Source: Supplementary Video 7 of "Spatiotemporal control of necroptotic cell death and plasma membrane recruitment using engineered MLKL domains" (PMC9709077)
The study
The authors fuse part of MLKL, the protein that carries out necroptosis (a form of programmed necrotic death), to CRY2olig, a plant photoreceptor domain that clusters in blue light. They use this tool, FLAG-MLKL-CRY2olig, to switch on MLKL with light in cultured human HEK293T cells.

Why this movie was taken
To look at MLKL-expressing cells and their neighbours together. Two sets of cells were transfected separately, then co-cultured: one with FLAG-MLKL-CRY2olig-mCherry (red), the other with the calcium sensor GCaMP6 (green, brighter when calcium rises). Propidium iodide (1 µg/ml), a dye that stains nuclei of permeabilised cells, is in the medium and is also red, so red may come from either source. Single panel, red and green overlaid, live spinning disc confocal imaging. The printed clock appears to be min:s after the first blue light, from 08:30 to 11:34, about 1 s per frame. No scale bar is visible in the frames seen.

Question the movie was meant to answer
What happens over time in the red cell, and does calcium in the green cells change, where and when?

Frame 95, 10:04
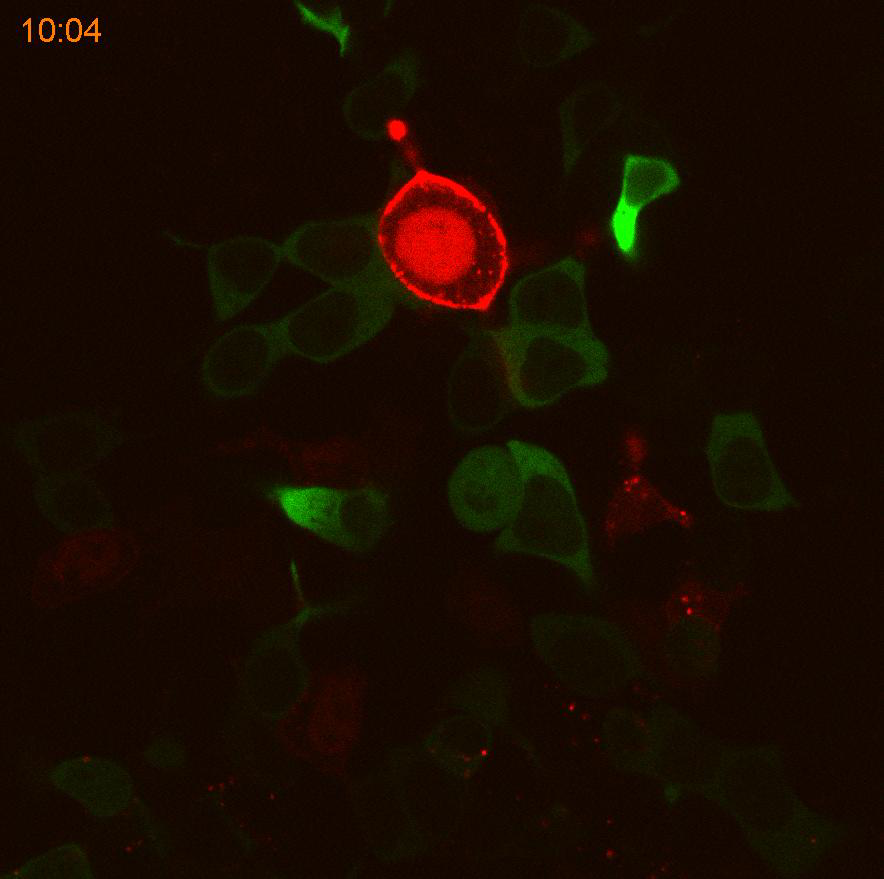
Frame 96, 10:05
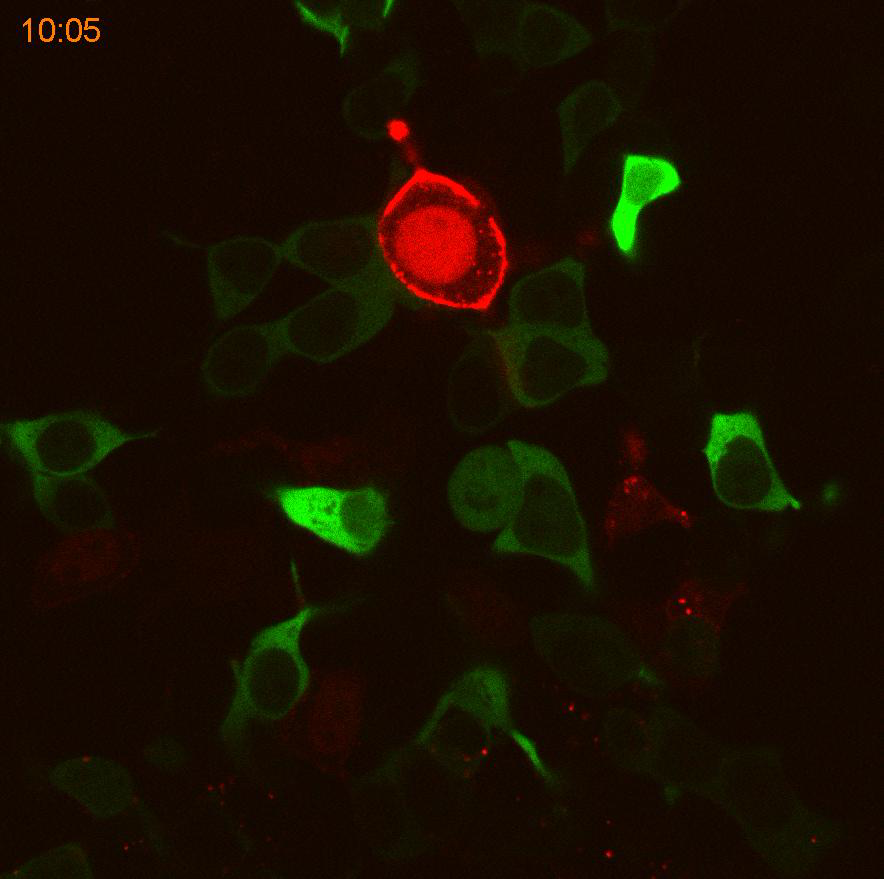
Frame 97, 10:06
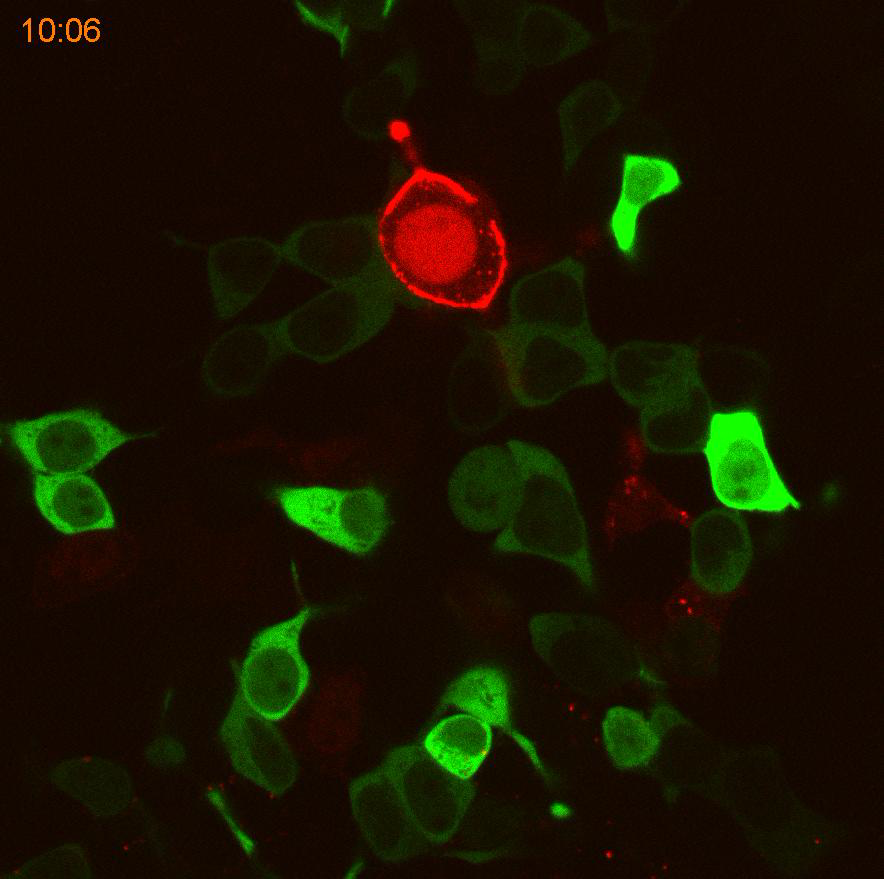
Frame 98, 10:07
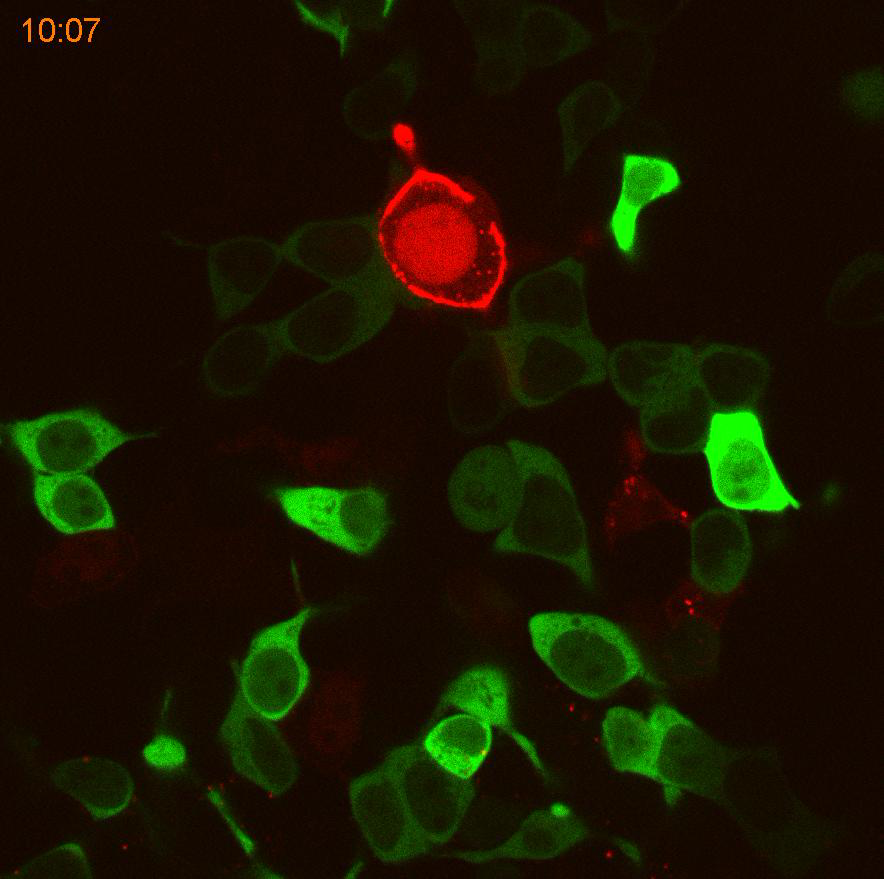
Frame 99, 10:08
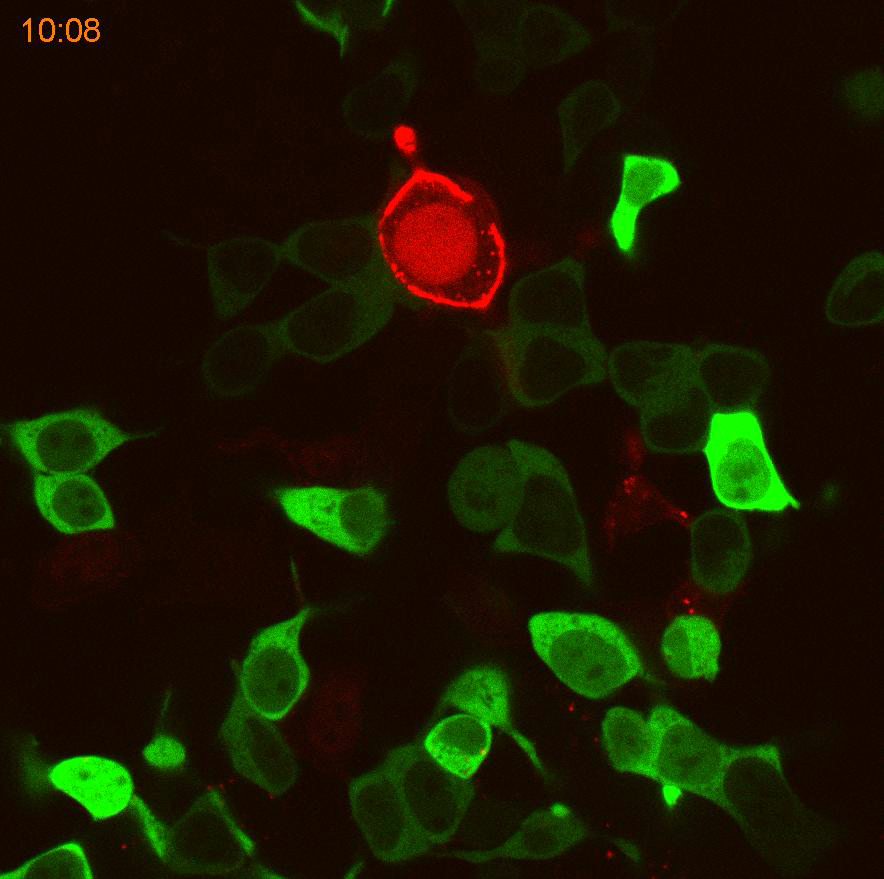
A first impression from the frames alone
Signal release precedes visible dye-like nuclear gain by about 17 to 19 s, after a nuclear loss phase. Neighbour calcium rises at 10:03 to 10:04, the MLKL cell nucleus dims until about 10:18, and only then brightens from the edge facing the break to near saturation by about 10:47. This suggests that damage signals leave before propidium iodide reports permeability, perhaps because the first opening passes small molecules or because dye must accumulate. The overlap of mCherry and propidium iodide can hide earlier dye entry beneath falling fusion signal, so the true delay may be shorter.

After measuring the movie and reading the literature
Death dye stains after neighbours' calcium alarm
In the one light-killed cell filmed here, neighbours' calcium rises within about a second of the membrane breaking, but the death dye becomes visible only some 10 to 16 seconds later, an order of events the authors already report.

What could not be tested comes first. No movie opened carries neighbour calcium with a separately coloured dye, and no sized probe exists, so the cause of the delay is untested. Video 7 shows one dying cell.

In that cell the order is clear. The first neighbour brightens at frame 94 (10:03), and 24 of 24 responding green regions have begun by frame 99. Within the same two or three seconds the MLKL outline develops a gap at upper right, a faint bulge appears through it, and the nucleus starts to swell. Nuclear red falls from about 236 to 156 at frame 108, then climbs to clipping. Four other red cells show no such change.

The dimming was read as loss. It is mostly swelling: tracked nuclear area grows 44% while area times intensity changes by about 3%, and boxed red stays near baseline through frame 106. Evidence against full retention is a 9% fall in a central disc, and early dye could mask some loss.

Red gain first appears at frames 104-108, depending on method, and reaches the centre at 113-116. The lag is therefore 10-16 s at the earliest sign. The gain does not start at the edge facing the gap. Both sector measurements place it on the opposite side, although tracking drifts toward that side and only one plane is imaged. In Video 4, one cell, Sytox starts beside the gap instead, so no rule follows.

Could falling mCherry hide earlier dye? Perhaps for several seconds. It cannot be the whole answer, because the paper used far-red MLKL with PI in its own colour and printed the same order in 3 of 3 cells: calcium at 430 s and PI at 448 s in Figure S2; calcium 58 s and 74 s before PI in Figure 4G. The Video 7 legend states the order outright.

The simplest account is that ATP, the signal apyrase removes for detached neighbours, acts within a second, while dilute PI must accumulate. Sytox fills 3 of 3 nuclei over minutes. Against this, PI in Video 2 jumps within one or two 30 s frames in 5 of 5 cells, and red in Video 7 waits before rising. A staged opening, small molecules first, therefore stays possible, at about one in five.

Verdict: the timing is already in the source paper. What remains is a description of swelling, dimming and starting side in a single cell.

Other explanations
1. Staged opening: ions and ATP first, a larger or second-site failure admits PI later (about 20%). For: boxed red flat for about 12 s, swelling from frame 94, bulge with a sharp contour, first gain opposite the gap. Against: no sized probe; a 9% fall in the central disc may be protein leaving; entry outside the plane is unseen; in Video 4 (1 cell) Sytox starts beside the gap; cytoplasmic RNA could buffer PI and make a lag.
2. PI enters at once, hidden by falling mCherry (about 7% as the whole explanation; may hide several seconds). For: one red channel; decay fits put first gain anywhere from frame 105 to 117 and tracked sectors at 104; flat total red could be loss balanced by entry. Against: separately coloured PI is still late in 3 of 3 cells; in S2 it is not seen at 430 s and is present at 448 s.
3. Focus, laser, display (under 3%): 4 of 4 other red cells show no parallel change; local movement of the collapsing cell can still bias the side-to-side result.
4. Regain is fusion protein, not PI (under 5%): boxed red rises 33% by frame 122; in Video 8 (1 cell, EGFP tag, no PI) nuclear signal falls from clipped 253 to about 200 with no regain.

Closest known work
Nearest: PMC9709077 (source, opened): same order in the same system, with separate PI; left over are only the second-by-second nuclear swelling, dimming and starting side, from one cell. 
PMC6203740 (opened, passages): live necroptosis imaging; infers HMGB1-mCherry leaves the nucleus before membrane rupture; no calcium-to-PI timing in passages read. 
PMC12111609 (opened, passages): single-cell ATP release with PI after microbubble cavitation; different trigger. 
PMC5752838 (opened, passages): review; MLKL channels, cation influx, explosive rupture. 
PMC7705454 (opened, passages): review; nanopores in necroptosis. 
PMC10366993 (opened, passages): optogenetic necroptosis with DRAQ7; no neighbour calcium timing in passages read. 
PMC7247012 (search abstract only): Ca2+ entry reveals pores that may be too small for dyes; electroporation. 
PMC9117937 (not available): compares PI uptake and ATP release by title; untested.

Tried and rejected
Exponential unmixing of mCherry from PI: onset depends on assumed floor and window (105-117). Gradient-based radius was noisy. Contour-tracked sectors (first attempt, a check, failed) agree on side but drift toward the bright side, so give only a lower bound on the lag. Onset map is usable only inside the nucleus. Videos 1, 2, 4 are at 30 s per frame, too coarse for the lag. First script for neighbour onset crashed. Staining opposite the gap as a rule: rejected, since Video 4 (1 cell) goes the other way.

